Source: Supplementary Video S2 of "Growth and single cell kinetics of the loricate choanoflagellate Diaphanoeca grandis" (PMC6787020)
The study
The authors grow Diaphanoeca grandis, a choanoflagellate isolated from a Danish fjord, on the bacterium Pantoea sp. as prey, and compare growth of whole cultures with the behaviour of individual cells. Each mature cell has a protoplast (the cell body, 4–6 µm) inside a lorica, a basket of silica strips about 16 × 28 µm.

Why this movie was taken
It is part of the single-cell observations. Unstained, living cells lie on the bottom of a well in a 96-well plate (200 µL seawater, 15 °C) in an oCelloScope automated digital microscope (4x optics). Single greyscale panel, no fluorescent markers. Scans were taken at 1 min intervals, each built from the in-focus planes of 15 raw images. The movie starts 3.8 days after inoculation and covers 100 min; many file frames are repeats. No clock or scale bar. Arrows added by the authors point out places of interest. The prey concentration for this well is not given in the caption.

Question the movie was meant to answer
What do individual D. grandis cells and their loricas do over 100 min, particularly where arrowed?

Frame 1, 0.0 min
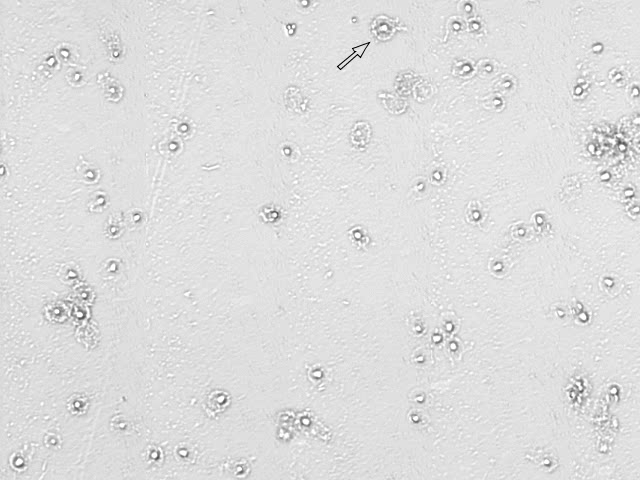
Each *Diaphanoeca grandis* is a single suspension feeder: its protoplast hangs inside a silica basket, the lorica, and carries a collar of microvilli around one flagellum. From other work, the beating flagellum drives water to the collar, where bacteria are caught and then engulfed. Control cells of this species carry varying bundles of silica strips on top of the collar, a full set marking a cell about to divide, and in species that store strips this way the daughter inherits the set and assembles its own lorica at once (PMC5046948). This movie probes what individual cells do with body and basket over 100 min, such as feeding, dividing, moving or abandoning the lorica.

At 3.8 days the culture is a mixed population. Most cells are occupied loricae, each with one compact, strongly refractile protoplast in a faint halo. Others, including a group of three below the arrowed cell and a single one nearby, show a granular basket without a clear protoplast, so their owners have probably died or left. A solitary dense ovoid at the upper right shows no halo and may be a naked cell. Some individuals have clumped, perhaps through tangled loricae or sticky debris. The arrowed cell has a large, dense protoplast and a projection on one side of its lorica; it may be preparing to divide, but one frame cannot show this. Flagella, collars and silica strips are not resolved, so feeding cannot be judged directly.

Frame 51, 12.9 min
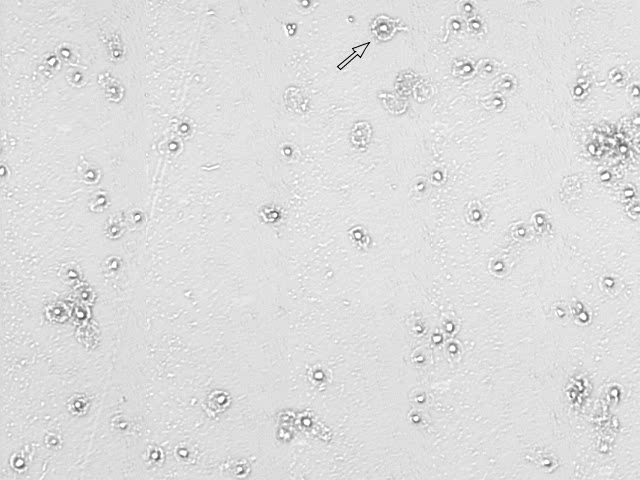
A naked, motile cell leaves the view early. The solitary ovoid near the upper right, which has no visible lorica, shifts steadily toward the nearby edge over about 2 min, is absent by 3.1 min and does not return. No basket is left where it lay, so flagellar swimming is the likely cause, although one-minute scans cannot exclude passive drift. Its neighbours keep their places, which argues against bulk flow. The culture therefore contains free protoplasts as well as loricate cells.

The arrowed individual still holds one dense protoplast in its lorica, with its side projection, so neither division nor escape has begun. A small body beside it comes close to the lorica by about 4–6 min, then moves away again. A feeding current or local water movement could push it; capture is not seen.

Most other occupied loricae hold position with only slight shifts or rocking, suggesting that contact with the floor or neighbours restrains them. The granular baskets also persist unchanged, fitting abandoned, durable silica frameworks.

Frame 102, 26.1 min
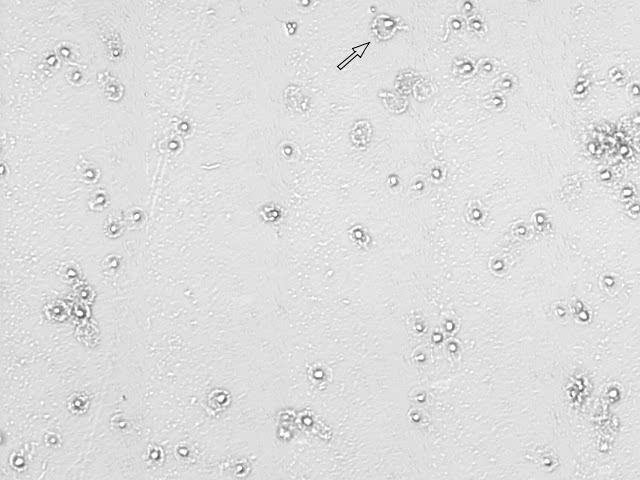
The arrowed individual is now moving its protoplast within its lorica. The cell body was near the centre until about 17 min, lies off-centre by 19.4 min, and now sits against the side bearing the projection, while the basket stays put. The protoplast has probably pulled loose from its normal suspension, perhaps as a first step toward leaving; the fixed outline and projection make rotation of the whole lorica unlikely. I see only one protoplast, so division is not supported. The small neighbouring body has again crept close to the lorica, without visible capture.

Meanwhile, a naked cell swims in and settles. A dense, elongated protoplast without a halo, probably the same one throughout, appears near the lower edge at 17.3 min, crosses mid-field by 19.6 min and stops beside a stationary pair by about 21–22 min. Its fast transit and abrupt stop among still neighbours suggest swimming followed by settling rather than bulk flow. It shows no outline for the next few minutes, but by 26.1 min it is becoming rounder and a small faint arc lies just beside it, possibly the first sign of a lorica. Most other cells and the granular baskets remain unchanged.

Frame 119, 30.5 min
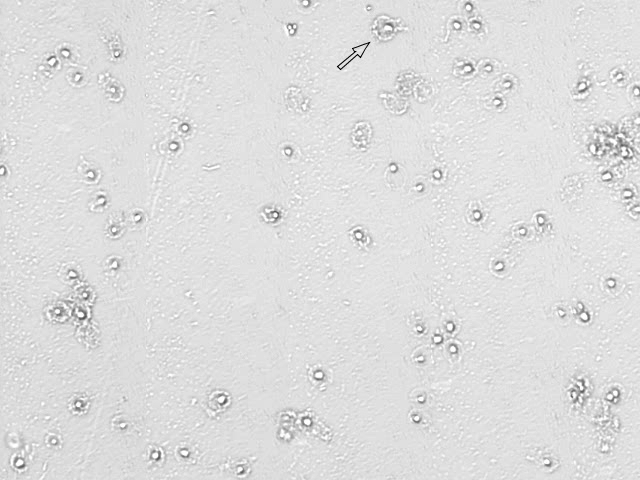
The naked cell that settled beside the stationary pair is assembling a lorica. The faint arc seen at 26 min grows outward step by step on one side of the protoplast, through 27–29 min, until by 30.5 min a clear rounded basket extends from a now compact, round protoplast at its margin. From bare cell to full outline takes about 5 min. This progressive growth, together with rounding of the cell, fits assembly better than a finished basket tilting into view. In loricate choanoflagellates that store strips before division, the daughter assembles its inherited set immediately (PMC5046948), so this may be a daughter, although its own birth was not seen.

Two other cells are dividing within their loricae. In the lower-right group a protoplast becomes dumbbell-shaped at about 28 min and is two bodies by 29.7 min. A cell at the edge of the large clump also becomes two-lobed at about 29–30.5 min. Such furrowing takes only a few minutes.

The arrowed protoplast remains inside its lorica toward the projection, with only a small further shift, so escape has not progressed. A pale, blurred body arrives near the lower left edge, perhaps a cell above the floor. Other occupied loricae and empty-looking baskets stay put.

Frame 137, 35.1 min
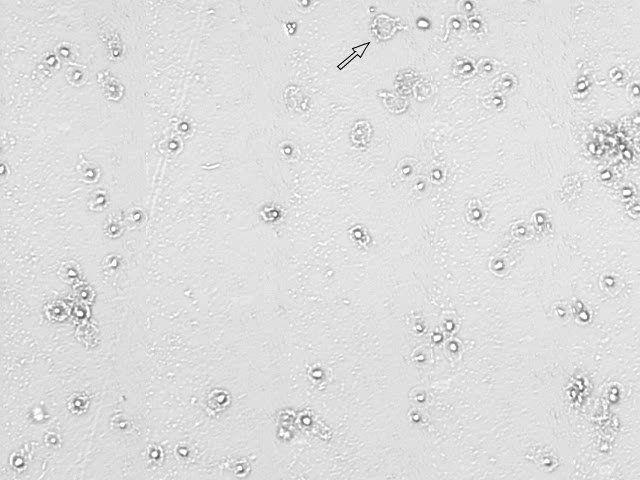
The arrowed individual has left its lorica. Its protoplast is still inside at 32 min, straddles the rim on the projection side by about 33 min, lies just outside by 33.6 min and is clear of the basket now. The earlier off-centre shift therefore preceded departure, and the exit itself took only a few minutes. The whole visible protoplast departs, so this is abandonment rather than ejection of one daughter. The empty lorica stays behind, granular and without a refractile body, closely resembling the other granular baskets, which supports departure as one way those arose. The free cell is dense and slightly elongated, so it does not look burst; flagellar motion or pushing probably drove it, though neither is visible. The trigger is unknown.

The newcomer beside the pair now moves with its new lorica. It drifts away from the pair by about 32–33 min with the outline still around it, then comes back and rests close to them by 34.6 min, leaving no basket behind. The outline travels with the protoplast, as expected of a completed lorica.

The clump-edge cell and the lower-right cell now each consist of two separate bodies, one small and round, the other larger, still touching. Both divisions are therefore complete, with neither sister released.

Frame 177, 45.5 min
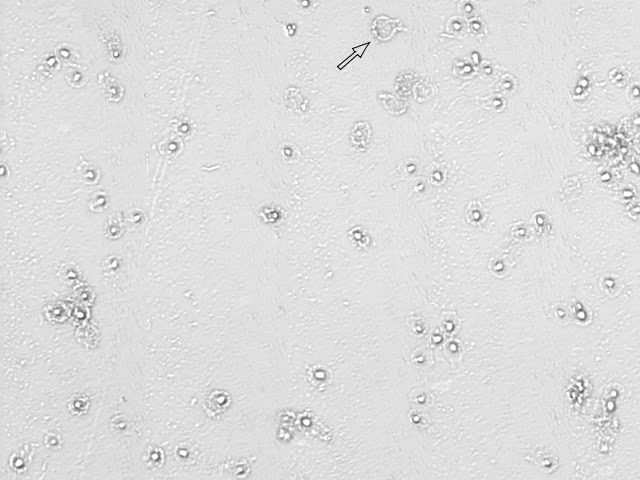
The protoplast that left the arrowed lorica is alive and mobile, not a shed remnant. It stays compact and intact, creeps only a few body lengths from its old basket until about 43 min, next to a neighbouring group, then turns and moves off faster. It can be followed scan by scan past that group to 45.5 min, when it lies, elongated and lorica-free, against the next occupied loricae. Slow creeping followed by faster movement suggests bouts of flagellar swimming, or release from contact with the floor, though the flagellum is unresolved. The vacated lorica keeps its shape and place.

Sister cells are leaving shared loricae. In the lower-right group the larger body separates from its smaller sister at about 45 min. At the clump edge, the larger body pulls off at about 43–44 min and moves away, while the smaller one keeps its place. This fits division with one daughter dispersing naked and the other keeping the basket. Above the large clump, another protoplast becomes two-lobed at 41–43 min and is two bodies by 44.4 min, a further division.

A further naked cell descends into focus near the lower left by 38.5 min. It pauses under an occupied lorica, then swims rapidly along the floor past another loricate cell at 43.9 min and off the lower edge. Occupied loricae hardly move.

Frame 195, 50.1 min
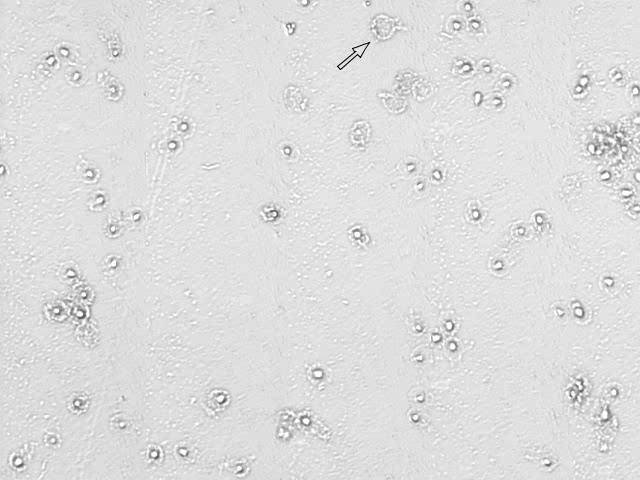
The naked protoplast, probably the one that left the arrowed lorica, is still alive and travelling close to the well floor. It passes slowly through the gap between two occupied loricae, is between them at 47–48 min, and has emerged on the far side by 48.6 min. It pauses there until 49.4 min, then crosses to the next occupied lorica within about a minute. Its neighbours keep their places, so bulk flow is an unlikely cause. Flagellar propulsion, slowed by contact with loricae or the floor, is the likelier explanation. It stays dense and elongated, with no visible basket forming around it 15 min or more after the exit.

In the lower-right group, the larger of the two sister protoplasts continues away from the smaller one and reaches a granular basket by about 48.6 min. The smaller sister stays inside the original lorica. This is the dispersal step after division, with one daughter released and one heir to the basket, rather than another abandonment.

The daughter shed at the clump edge drifts to the border of the view. Above the clump, the two newly divided bodies stay pressed together in one lorica. The arrowed basket stays empty and intact, and most loricate cells remain in place.

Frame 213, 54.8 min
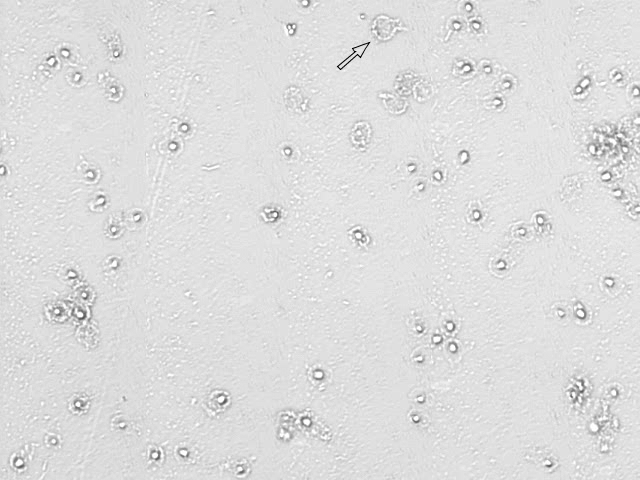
The naked protoplast leaves the loricate cells it had been brushing past and crosses open floor alone. It covers more than a lorica length within about a minute after 50.1 min, slows by 51.7 min, and then only creeps, ending near a trio of loricate cells. No neighbour was in contact when it slowed, so obstruction by loricae cannot explain every pause. The cell's propulsion probably varies, or it sticks intermittently to the floor. It remains dense and intact with no basket, some 20 min after the arrowed cell's exit, if this is the same individual.

In the lower-right group, the released daughter moves along the side of the granular baskets by about 53–55 min and looks brighter, so it may also be rising off the floor. Its sister remains alone in the parental lorica.

Below the large clump, another protoplast begins to shift out of its basket at about 52.7 min, leaving a faint concentric outline beside it; no second body is seen there.

A small body again drifts toward the arrowed lorica, now vacant, which weakens the feeding-current explanation for its earlier approaches if it is the same one. Most loricate cells stay put.

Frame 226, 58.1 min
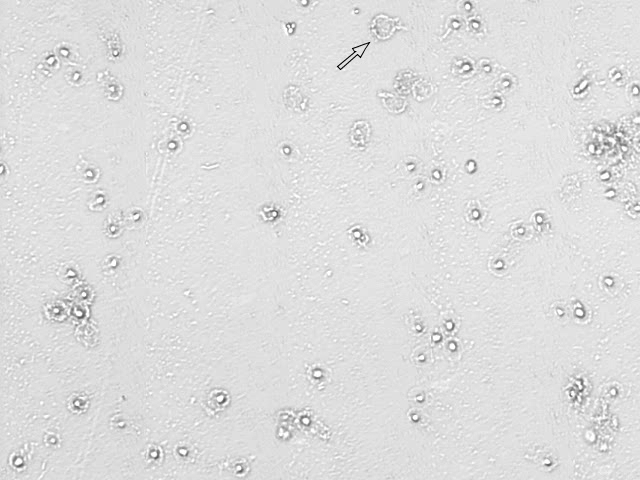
The naked protoplast has slowed to a crawl, moving only about one body length in just over 3 min, away from the trio of loricate cells and over open floor. It becomes rounder but stays dense and intact. Weak flagellar propulsion or intermittent sticking could explain the slow pace. No lorica forms around it about 25 min after the arrowed cell's exit, if this is the same individual.

Beneath the large clump, a second protoplast is probably abandoning its lorica. It has moved sideways out of a faint concentric outline by 55.8–56.8 min and keeps edging away, and no sister body is visible in the basket it leaves. This resembles the arrowed cell's exit, although crowding by neighbouring baskets leaves some doubt.

The released daughter in the lower-right group moves clear of the granular baskets and turns into a broad, pale-ringed body. That look matches a cell out of focus, so it is probably rising off the floor rather than swelling. The arrowed lorica remains empty as the small body drifts away, and most loricate cells stay put.

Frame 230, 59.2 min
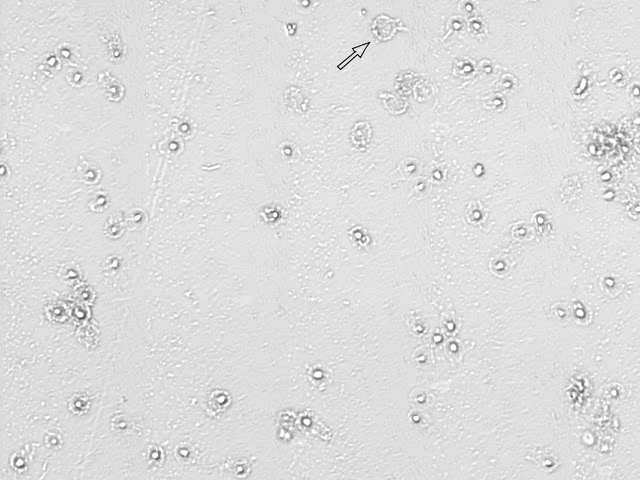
The naked protoplast is still creeping over open floor, heading farther from the loricate trio and covering a little under one body length in this one scan, somewhat faster than its average over the previous few minutes. Its outline changes from a smooth ovoid to slightly lobed. A naked choanoflagellate can deform, so this may be real, but the cell could simply have turned. No lorica strips or halo appear around it.

Above the large clump, the two sister protoplasts formed at about 44 min remain pressed together in one lorica. They now look like one long, bent body as they swing more upright, so the pair is pivoting in place and neither sister has left some 15 min after division.

The small body again approaches the empty arrowed lorica, further evidence that no feeding current from that lorica's former occupant is needed to move it. The released daughter near the lower-right group shows a pale ring with a darker centre, which fits a cell floating above the floor. Other loricate cells hold position.

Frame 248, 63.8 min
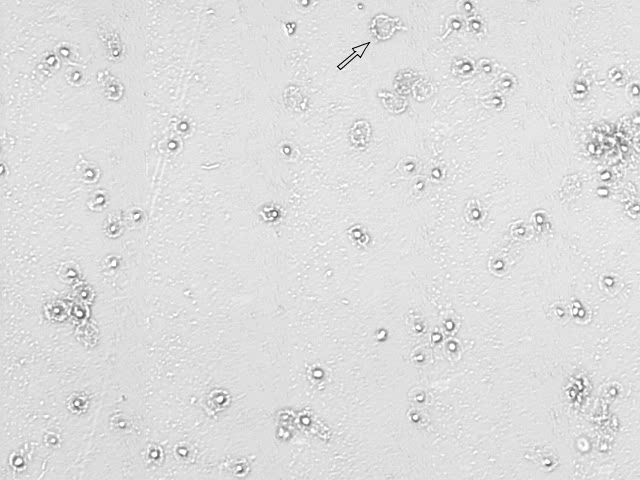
The naked protoplast switches from creeping to rapid travel. It reaches a loricate cell by about 61 min, then crosses more than three lorica lengths of open floor in about a minute and passes beyond the five-cell group by 63.8 min. Its neighbours stay still, so this is probably flagellar swimming. About 30 min after the arrowed cell's exit, if this is the same individual, it remains vigorous and shows no lorica.

In the close pair at the right, a protoplast divides inside its lorica. The larger body broadens by 59.7 min, is pinched into two equal lobes at 61 min and lies as two small bodies by 62 min, so the visible furrowing takes 2–3 min. The lobes form while the lorica rim stays fixed, which rotation of the basket would not produce. A fainter refractile structure lies against them throughout; it could be the bundle of stored silica strips carried on the collar, which other work describes in this species before division (PMC5046948), but it is not resolved.

The sister pair above the clump looks more compact, probably because the two bodies have turned to lie across one another in their lorica. No cell is seen to leave it.

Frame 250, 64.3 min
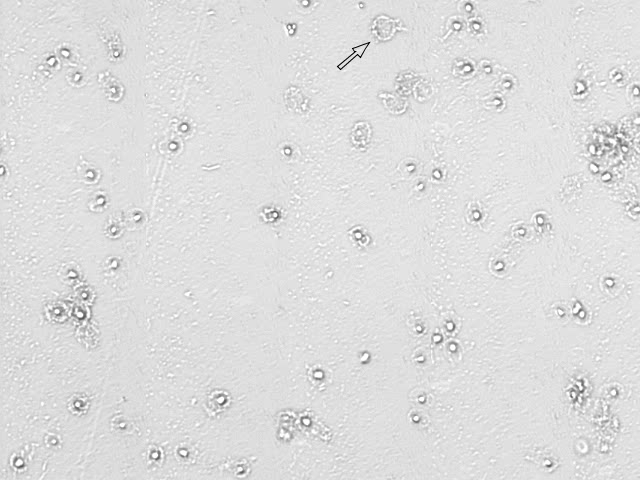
The naked protoplast keeps swimming, but its fast dash has eased. It moves about one lorica length in this single scan, away from the five-cell group and toward a solitary loricate cell. It is still dense, intact and without a basket, about 30 min after the arrowed exit if it is the same individual.

Just below the large clump, the protoplast that had crept out of its basket makes a sudden move. It passes its loricate neighbour and now lies at the clump's lower edge, while that neighbour and the faint empty outline stay where they were. A slow crawl followed by a jump within one scan resembles the other naked cell's swimming bouts.

In the dividing cell at the right, one of the two sister bodies shifts away from the other and now overlaps the fainter structure above them, giving an elongated mass beside one round body. The sisters are rearranging inside the lorica, as expected soon after division. The arrowed lorica remains empty, and other loricate cells stay in place.

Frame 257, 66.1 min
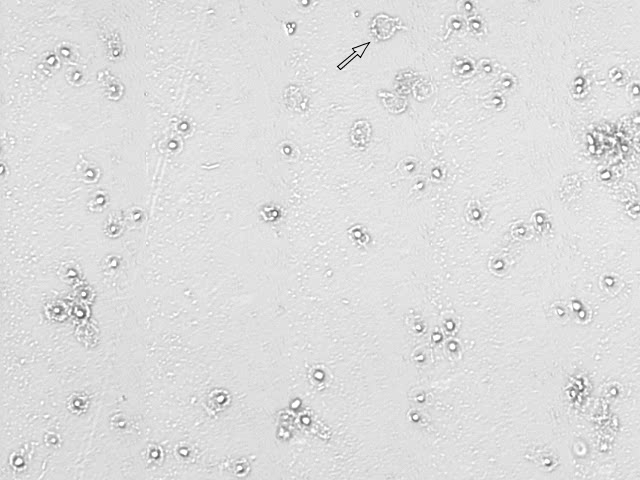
The naked protoplast keeps travelling over the well floor and ends against occupied and granular baskets. It goes a little over one lorica length to stop beside the solitary loricate cell by 64.9 min, then passes that cell and reaches the group by 66.1 min, covering nearly two lorica lengths in that step. Its neighbours stay put, still favouring flagellar swimming. It remains dense, slightly lobed and lorica-free; contact with the group may only be another pause, and entry into an old basket is not seen.

The other naked cell has moved from below the large clump to the clump's nearest edge by 64.9 min and works along that edge by 66.1 min, leaving its former neighbour and the empty outline behind. It shows no lorica.

The cell above the clump again shows two stacked bodies, as expected of sisters still sharing one lorica about 20 min after division. In the more recent division at the right, the two daughters now lie end to end, one in the basket and one toward its open side, with the fainter structure no longer separate. The arrowed lorica stays empty.

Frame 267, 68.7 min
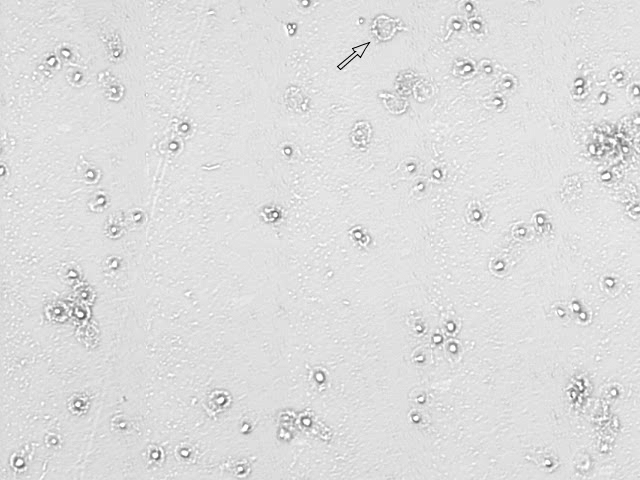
The naked protoplast leaves the group it had reached, so that contact was another brief pause rather than entry into an old basket. It moves about one lorica length by 66.7 min, then continues at roughly half that per scan toward the solitary loricate cells. The group keeps its arrangement, which still favours flagellar swimming, slowed near the floor, over flow. The cell remains dense and elongated with no basket, about 35 min after the arrowed exit if it is the same individual.

A second apparently naked protoplast is probably leaving the large clump. A bright body edges along the clump's upper margin by 66.9–68 min, and a compact cell without a visible lorica lies in the gap beside the stacked pair by 68.7 min. It may be the cell that joined the clump earlier, so such contacts appear reversible.

The solitary loricate cell above the lower group has a narrower outline, probably from tilting. The arrowed lorica stays empty as the small body approaches again.

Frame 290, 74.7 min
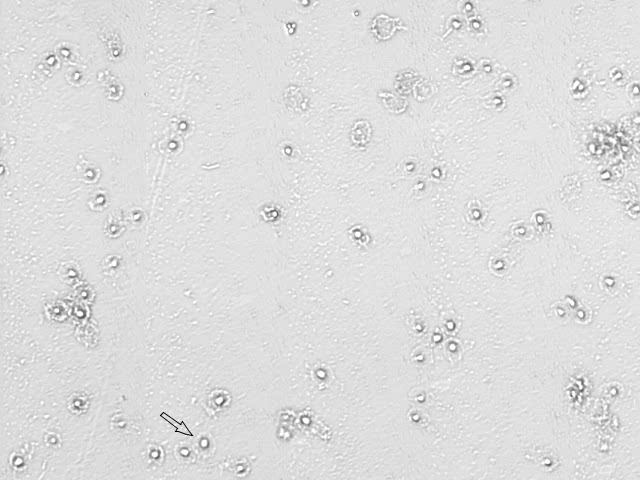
The naked protoplast builds a new lorica, about 37 min after the arrowed cell's exit if it is the same individual. It is still bare at 69.8 min. By 70.8 min it has stopped about one lorica length from a solitary loricate cell and a faint outline bulges from one side. By 72.4 min it has moved closer to its neighbour, become rounder, and carries a larger, clear outline extending away from it, with the protoplast at the margin. By 74.7 min, when the authors' arrow marks it, the outline surrounds the cell. This matches the newcomer's assembly at 26–30 min: stopping, rounding, and a basket appearing on one side within minutes. The cell did not divide in view, so it must have carried a set of silica strips or made one while naked. Individual strips are not resolved.

The naked cell from below the large clump rests against a loricate cell until about 72 min, then swims on toward the upper edge by 73.6 min and is gone by 74.7 min, still without a basket.

In the recent division at the right, the outer daughter pulls clear of the lorica by 74.7 min as a naked ovoid, some 13 min after furrowing, while its sister stays inside. In the lower right, the floating daughter drifts to the lower edge; a dense cell, probably the same one, appears there at 72.4 min, touches a loricate cell and is gone.

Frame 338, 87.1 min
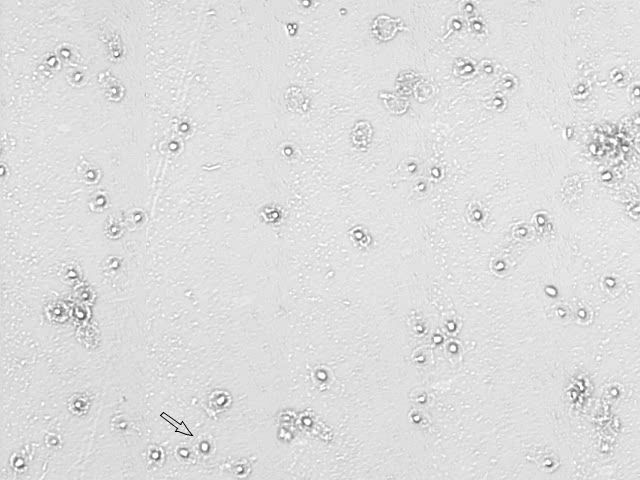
Two divisions now end in dispersal of one naked daughter. Above the large clump, the sister pair that formed at about 44 min resolves into side-by-side bodies by 76.7 min. One then stretches outward, is drawn thin as it passes the lorica, pulls free between 80.9 and 82.9 min as a slim, basket-free cell, and slows beside the clump. One compact protoplast keeps the lorica. The pair shared it for nearly 40 min, much longer than the 13–16 min in the other two solitary dividing cells, so the delay between division and release varies.

At the right, the ovoid daughter creeps away by about one lorica length over the interval, while its sister and the smaller neighbouring cell stay put. Its large size beside the small sister left behind suggests that the departing daughter is the bulkier one, though orientation could contribute. Neither free cell shows a basket yet.

The arrowed cell stays beside its neighbour, shifting only slightly, and its new outline remains around it, so the lorica is a lasting structure rather than a passing focus effect. Its roaming has ended with assembly, as expected once a basket adds drag and contact with the floor, though strips are not resolved.

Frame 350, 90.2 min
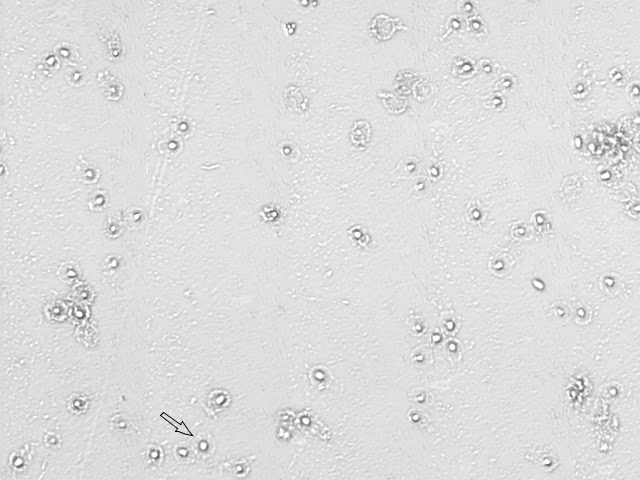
The two free daughters remain intact and lorica-free, and they move in different ways. The dense ovoid from the division at the right creeps over open floor, farther from its sister and their neighbour. It covers only about one body length in 3 min, roughly along its own long axis. That fits weak propulsion by its flagellum, slowed by the floor, better than flow, since its neighbours stay put. The daughter that pulled away above the clump hardly moves until 88.6 min, then shifts within one scan toward the edge of the large clump and stays there. It also looks broader and brighter, probably because it turned or changed height.

This second cell has been free for at least 7 min, and the ovoid for about 15 min, without a visible basket. Since the arrowed cell roamed naked for about 37 min before a quick assembly, a long naked phase is no evidence against stored strips; assembly may wait until the cell settles.

The arrowed cell stays beside its neighbour, and its outline persists, nearly 20 min after it was first visible. That favours a real lorica over a passing focus effect, though strips remain unresolved.

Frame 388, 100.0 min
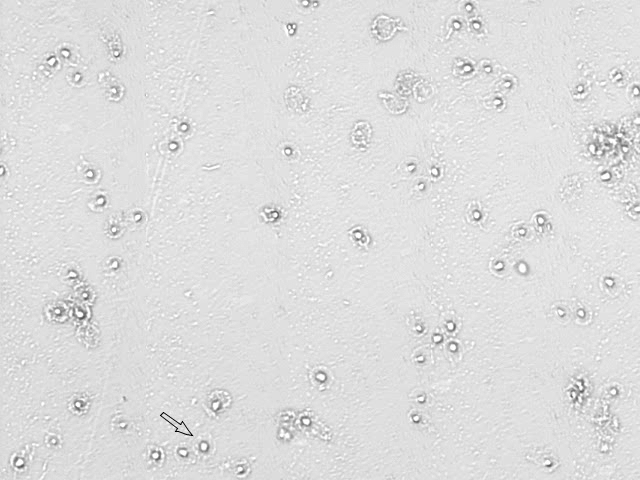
The two free daughters end the movie in different ways. The ovoid from the division at the right creeps about one lorica length to a solitary loricate cell, slowing after about 95 min. Beside that cell it becomes rounder, broader and paler. It may be settling as the arrowed cell did, but the change could equally be turning or lifting slightly off the floor. It has been free for about 25 min without a basket, less than the arrowed cell's 37 min, so later assembly remains possible. The daughter at the clump leaves its edge by about 92 min; a similar body then appears just under the clump, edges outward by 95 min and is gone by 96.4 min. If it is the same cell, it swam round the clump and then away or off the floor.

Just above the arrowed cell, a large loricate individual moves its protoplast from one side of its basket to the opposite rim, starting at about 96.4 min and clear by 97.4 min, while the basket outline stays fixed. This resembles the displacement before the first exit, but no exit is seen before the movie ends.

The arrowed cell stays settled with its outline for a further 10 min, so its rebuilt lorica has now lasted about 29 min, though its strips were never resolved.

